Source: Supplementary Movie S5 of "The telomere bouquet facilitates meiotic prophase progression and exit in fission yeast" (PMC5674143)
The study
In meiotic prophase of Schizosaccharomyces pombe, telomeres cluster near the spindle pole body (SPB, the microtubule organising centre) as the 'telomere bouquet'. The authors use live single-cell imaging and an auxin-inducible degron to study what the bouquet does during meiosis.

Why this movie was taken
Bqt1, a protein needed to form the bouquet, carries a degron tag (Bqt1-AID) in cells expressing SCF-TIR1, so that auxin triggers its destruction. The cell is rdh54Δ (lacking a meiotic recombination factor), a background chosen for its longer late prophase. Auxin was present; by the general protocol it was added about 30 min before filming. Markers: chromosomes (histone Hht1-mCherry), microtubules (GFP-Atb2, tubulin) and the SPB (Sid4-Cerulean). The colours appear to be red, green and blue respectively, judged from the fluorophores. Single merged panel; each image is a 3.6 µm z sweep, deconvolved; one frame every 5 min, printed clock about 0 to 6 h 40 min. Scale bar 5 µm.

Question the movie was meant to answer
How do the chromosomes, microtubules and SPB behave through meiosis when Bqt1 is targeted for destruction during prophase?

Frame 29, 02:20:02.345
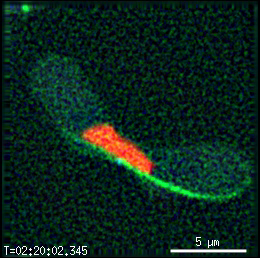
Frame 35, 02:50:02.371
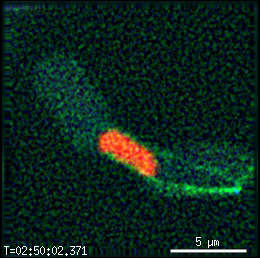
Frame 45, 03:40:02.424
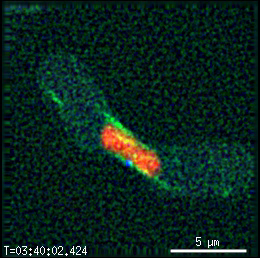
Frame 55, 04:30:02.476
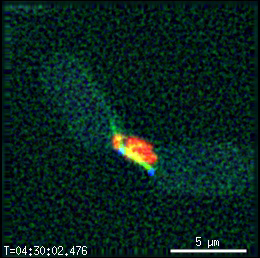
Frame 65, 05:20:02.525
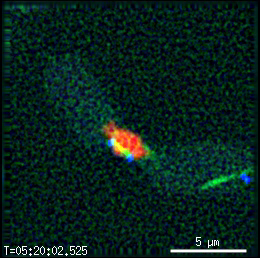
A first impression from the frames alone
About 90 min pass between the end of horsetail motility and SPB separation. Sid4 stops crossing the cell at about 3:00 but is still one focus at 4:20, with two foci resolved only at 4:30. The motility programme has ended, yet spindle entry waits. Inference: losing telomere contact may delay local mitotic-kinase activation (CDK-cyclin B, Polo) at the SPB, so the bouquet would help the cell leave prophase as well as move chromosomes. The rdh54Δ damage checkpoint also lengthens late prophase, so one cell cannot assign the delay.

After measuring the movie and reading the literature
Pole splitting lags the end of nuclear sweeping
In this one yeast cell about an hour and a half passes between the end of nuclear sweeping and the splitting of the spindle pole, a wait the source paper already measures in many cells and links to late arrival of the division kinase at the pole.

In fission yeast meiotic prophase the spindle pole body (SPB) drags the nucleus back and forth, settles mid-cell, then splits to make the spindle. The first reader noted a long gap between settling and splitting in this auxin-treated Bqt1-AID rdh54D cell, and proposed that loss of telomere contact delays kinase activation at the SPB.

What is untested comes first. The movie carries no Bqt1, telomere or kinase marker, and it is one cell. It cannot show why the SPB waited. The interval for Bqt1-AID cells with and without auxin is not plotted in any figure I opened.

The observation is seen, in 1 of 1 cell. The SPB returns from its last excursion at 2:55, remains a single focus to 4:20, and is double at 4:25: 90 minutes, or 75-80 with a later settling point. In the same rdh54D background a wait of 55 minutes or more occurs in 2 of 2 auxin cells and 0 of 1 no-auxin cell, which took 20-25 minutes. The second auxin cell briefly shows a double peak earlier, which would shorten its wait, and an auxin cell from another strain waited only about 35 minutes.

The paper already reports this. It names the interval the post-horsetail stage and gives medians of 25 minutes in wild type, 50 in rdh54D, and 40 or 90 in rdh54D bqt1D with normal or defective SPBs. Cyclin B reaches defective SPBs about 28 minutes after settling. The abstract draws the same conclusion for CDK1-cyclin B, and Fig 8c describes this very cell, with the spindle at 265 minutes. Polo is not addressed. I put a material contribution of bouquet loss in this cell at about 60%. The rdh54D background alone, with its long tail, is the main rival; since this SPB does split, the cell cannot simply be assigned to the 90-minute class. One auxin example in S12 shows little extension by eye. Auxin itself is unlikely: 50 of 50 cells without TIR1 progressed alike.

One annotation differs. The legend places condensation at 180 minutes, but chromatin area stays flat until about 242 and then falls by a third. The midpoint of that fall precedes SPB splitting by about 0 minutes without auxin, and by 11-12 and 31-34 minutes in the two auxin cells. This corrects my earlier view that nucleus and SPB leave prophase together. It is three cells and a proxy. The finding is real, fits its genotype, and is published.

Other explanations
1) rdh54D checkpoint alone. For: median doubled to 50 min with a long tail, lost with rad3D or chk1D (Fig 2b). Against: S3, same background, 20-25 min (1 cell); bqt1D extension survives rad3D (Fig 5d). About 30% as sole cause in this cell. 2) Auxin or TIR1 effect. For: the printed controls score SPB defects or general progress, not this interval. Against: 0 of 113 (Fig 7c) and 0 of 38 (S11d) untagged cells with aberrant SPBs; 50 of 50 no-TIR1 cells given auxin progressed alike (S12a). About 5%. 3) An earlier split hidden below resolution. For: focus slightly enlarged from frame 52. Against: would shift the time by only 10-15 min. Under 5%. 4) Ordinary cell-to-cell spread: n is 1, so it cannot be excluded and overlaps rival 1.

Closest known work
PMC5674143 (opened; source): same interval, same cell, same CDK1-cyclin B proposal. Left as new: nothing of substance, only the condensation timing in one cell. PMC5017736 (opened in passages): defines the post-horsetail stage with microtubules along the cell axis and reports bouquet-loss spindle and kinetochore defects; the passages read do not time SPB splitting. PMC10679444 (opened in passages): 2023 review citing the source for a prolonged bouquet stage. PMC4660835 (searched for duration/delay words, no match).

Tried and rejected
Simultaneous exit of nucleus and SPB: rejected, since S4 and S5 show a lag after compaction. Condensation at 180 min: no step in area. Assigning this cell to the 90 min median class: withdrawn as evidence, because the class is chosen by SPB phenotype and the cell does split. Microtubule area outside the chromatin: noisy; falls from 4.4-6.3 to about 3.8-4.0 um2 near 180 min, which does partly agree with the legend's microtubule statement; short axial bundles remain until about 4:05 and resemble the normal post-horsetail array. Blue debris in frames 8, 43, 44, 49 excluded by eye. A check's main-movie track was masked too tightly and dropped.

